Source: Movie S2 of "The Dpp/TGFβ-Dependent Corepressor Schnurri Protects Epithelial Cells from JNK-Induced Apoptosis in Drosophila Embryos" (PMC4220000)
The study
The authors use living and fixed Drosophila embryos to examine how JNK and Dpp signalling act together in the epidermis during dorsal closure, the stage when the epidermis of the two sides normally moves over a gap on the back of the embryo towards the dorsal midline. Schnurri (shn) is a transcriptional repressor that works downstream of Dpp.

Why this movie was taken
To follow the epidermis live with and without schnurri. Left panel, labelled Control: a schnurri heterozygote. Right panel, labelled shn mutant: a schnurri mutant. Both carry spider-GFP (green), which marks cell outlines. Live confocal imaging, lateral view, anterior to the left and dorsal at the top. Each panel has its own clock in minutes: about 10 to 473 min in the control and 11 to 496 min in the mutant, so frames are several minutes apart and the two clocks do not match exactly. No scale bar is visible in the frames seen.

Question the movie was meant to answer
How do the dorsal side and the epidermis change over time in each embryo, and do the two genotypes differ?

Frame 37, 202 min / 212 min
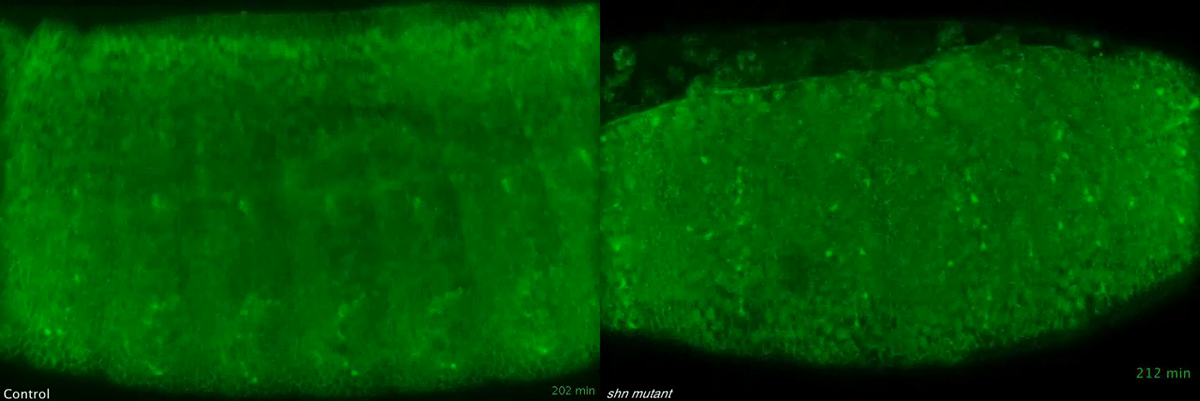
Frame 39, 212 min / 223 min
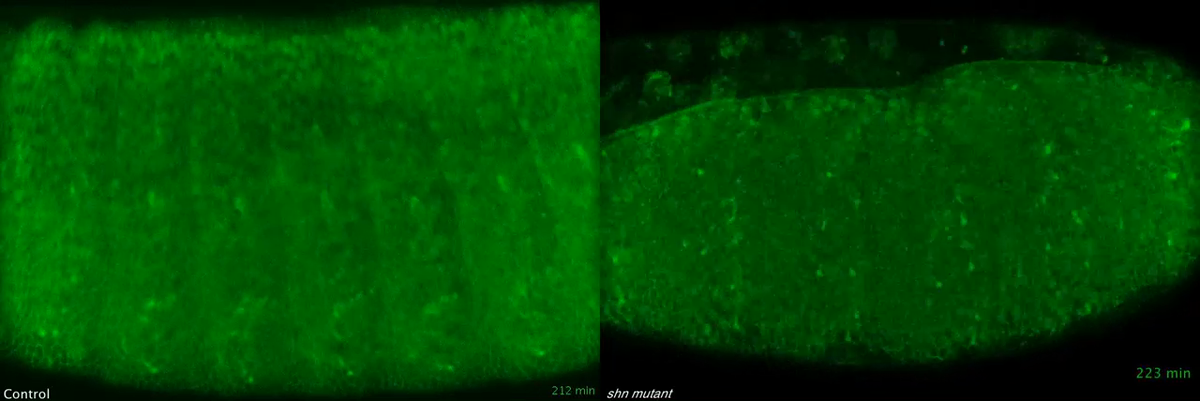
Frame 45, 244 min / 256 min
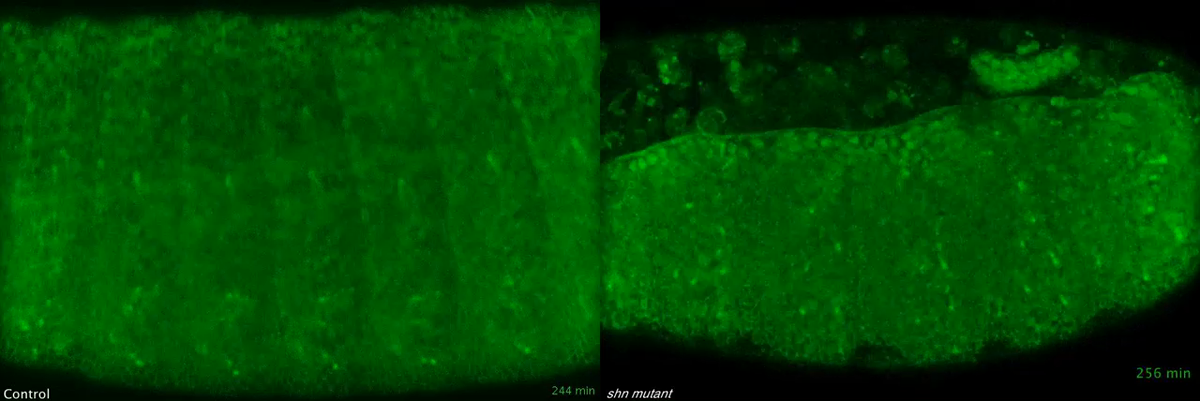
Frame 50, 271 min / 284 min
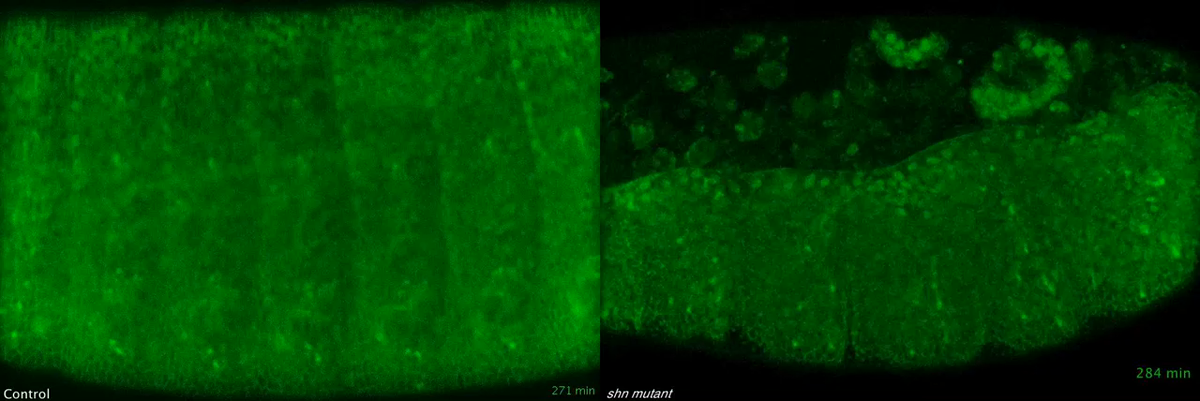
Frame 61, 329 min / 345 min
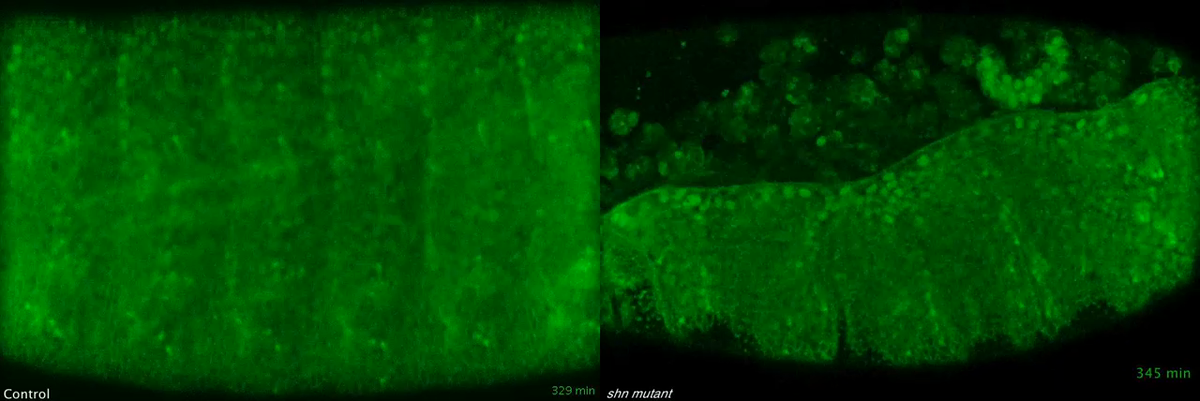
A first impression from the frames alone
A file of bright rounded cells stays in register with a border that never closes. Seen: rounded cells appear just inside the border by about 200 min. They become an orderly, mostly single file anteriorly and remain beside the border until about 479 min while the border sinks and changes shape. Established: in wild-type embryos heart precursors lie beneath the dorsal epidermal edge and travel with it, and Dpp promotes dorsal mesoderm fates. Inference: if these are cardioblasts or pericardial cells, this part of the heart lineage was specified and its registration with the epidermal edge survived without Schnurri or closure. Their persistence for hours makes rapidly clearing apoptotic cells less likely, although cells could be continually replaced.

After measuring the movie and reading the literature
Bright cells persist beside an unclosed embryo border
In one fly embryo lacking Schnurri, a row of small bright round cells lies just inside the free edge of the skin for about four hours and a minority of them (9 of 39) could be followed singly through most of that time, but the movie cannot show whether they are heart cells or skin cells.

The tests that would name these cells, lineage markers, optical depth and caspase, cannot be run on this movie, and two measurements speak against a strong reading: backward tracking reproduces only 9 of 16 long tracks, and the source shows a narrow reaper-expressing epidermal band at the same edge.

What is seen is real. In one schnurri mutant embryo small bright rounded cells lie just inside the free dorsal edge, clear from frame 40 to about 84. They form a mostly single file anteriorly and a deeper cluster at mid-body. Border spots have contrast 22.8 against about 13 deeper in the flank.

Persistence is shown for a minority. Of 39 cells beside the border at frame 60, 9 were followed from frame 50 or earlier to frame 80 or later; deeper bands gave 3 of 30 and 2 of 26. Tracks with at least 24 detections numbered 14, against 1-3 in shuffled movies. The border-fixed kymograph shows continuous traces. These cells are unlikely to be rapidly clearing corpses; the other 30 could have been replaced, moved or simply missed.

'In register' is weaker than it sounds. The edge sank by about 90 px over frames 40-55 and then nearly stopped, and landmarks across the flank moved 56-72 px in nearly the same interval. The row rides with the flank. The two trackers disagree on its exact depth before frame 54.

Identity is close to a tie. Heart precursors fit position and order, and are known to stay near migrating ectoderm. Epidermal edge cells fit too: the paper shows reaper and JNK-reporter lines there in late schnurri embryos, and the control has equal-sized beads in its flank, 8.1 against 7.8 px, in segmental columns. Cardioblasts are also reported to move independently of a stalled leading edge, so staying beside it is no heart signature. Compact, static cells do not resemble macrophages.

The paper prints the beads unlabelled in Fig. S3D; it discusses epidermal loss, debris and macrophages, and its text gave no heart passage. The nearest opened paper, PMC11698496, has marked heart-lineage cells near stalled edges in another mutant. Only the schnurri genotype would be new, and only if markers show the cells to be cardiac. Nothing here tests whether heart cells need Schnurri.

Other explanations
1. Living epidermal edge cells, including the JNK- and reaper-positive band, or rounded or attachment-like epidermal cells (about 37%). For: Fig. S1Q,R shows reaper along the dorsal edge after stage 13, patchily beaded, and its legend says a band of expression remains; Fig. 4F shows a thin JNK-reporter line there; control beads have the same width, 8.1 against 7.8 px; the whole flank co-moves. Against: control beads run in segmental columns across the flank, not along the edge; the reporter line looks thinner than the bead row, though the scales were not matched.
2. Dying epidermal cells, continually replaced (about 10%). For: reaper at the edge, nuclei falling from about 360 to about 210 in shn (Fig. S4G), 30 of 39 cells not tracked through. Against: 9 of 39 tracked through and continuous kymograph traces.
3. Macrophages (about 4%). For: the Fig. S3 legend says many scurry around the dorsal edge. Against: the row is compact and static; the large granular cells in the gap fit better.
4. Amnioserosa, neurons or another type (about 9%). Amnioserosa-like nuclei persist, but in the gap; dorsal Cut-positive cells fall from about 10 to about 1 (Fig. 4E), against dorsal neurons.

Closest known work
PMC4220000 (source; passages and figures opened): same experiment; beads printed in Fig. S3D but not mentioned; reaper and JNK bands reported at the same edge.
Nearest on heart cells beside a stalled edge: PMC11698496 (passages opened). Lymph gland and cardioblasts lie under the epidermis; with stalled closure the lymph gland may or may not align with the edge, and cardioblasts are said to migrate independently (its citations Haack 2014 and Balaghi 2023 not opened). Differs: hlh54f, fixed, with markers.
PMC3305622 (passages opened): cardioblasts stay close to migrating ectoderm and exist in scb mutants with incomplete closure. Differs: integrin mutants, marked cells.
PMC3247863 (passages opened): raw mutants overspecify then lose heart cells; excess Dpp, the reverse of shn; no shn passage returned.
PMC4520567 and PMC9553006: opened, nothing on this.
Left as new, only if the cells are proved cardiac: the shn genotype. Ten searches found no open paper on heart cells in shn; the 1995 shn papers were not readable.

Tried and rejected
First border finder jumped to tubes in the gap; replaced by a continuous one. Longest-track length rejected: shuffled frames reach 43. Test of whether flank landmarks are consumed while the file holds station: inconclusive, all bands moved together. Forward-backward tracking check: only partial agreement, 9 of 16, so the persistence claim was cut to a cohort count. Earlier view that tracking makes dying cells unlikely was softened after checks. Histone-RFP movies do not resolve a row. No micron conversion, as there is no scale bar.

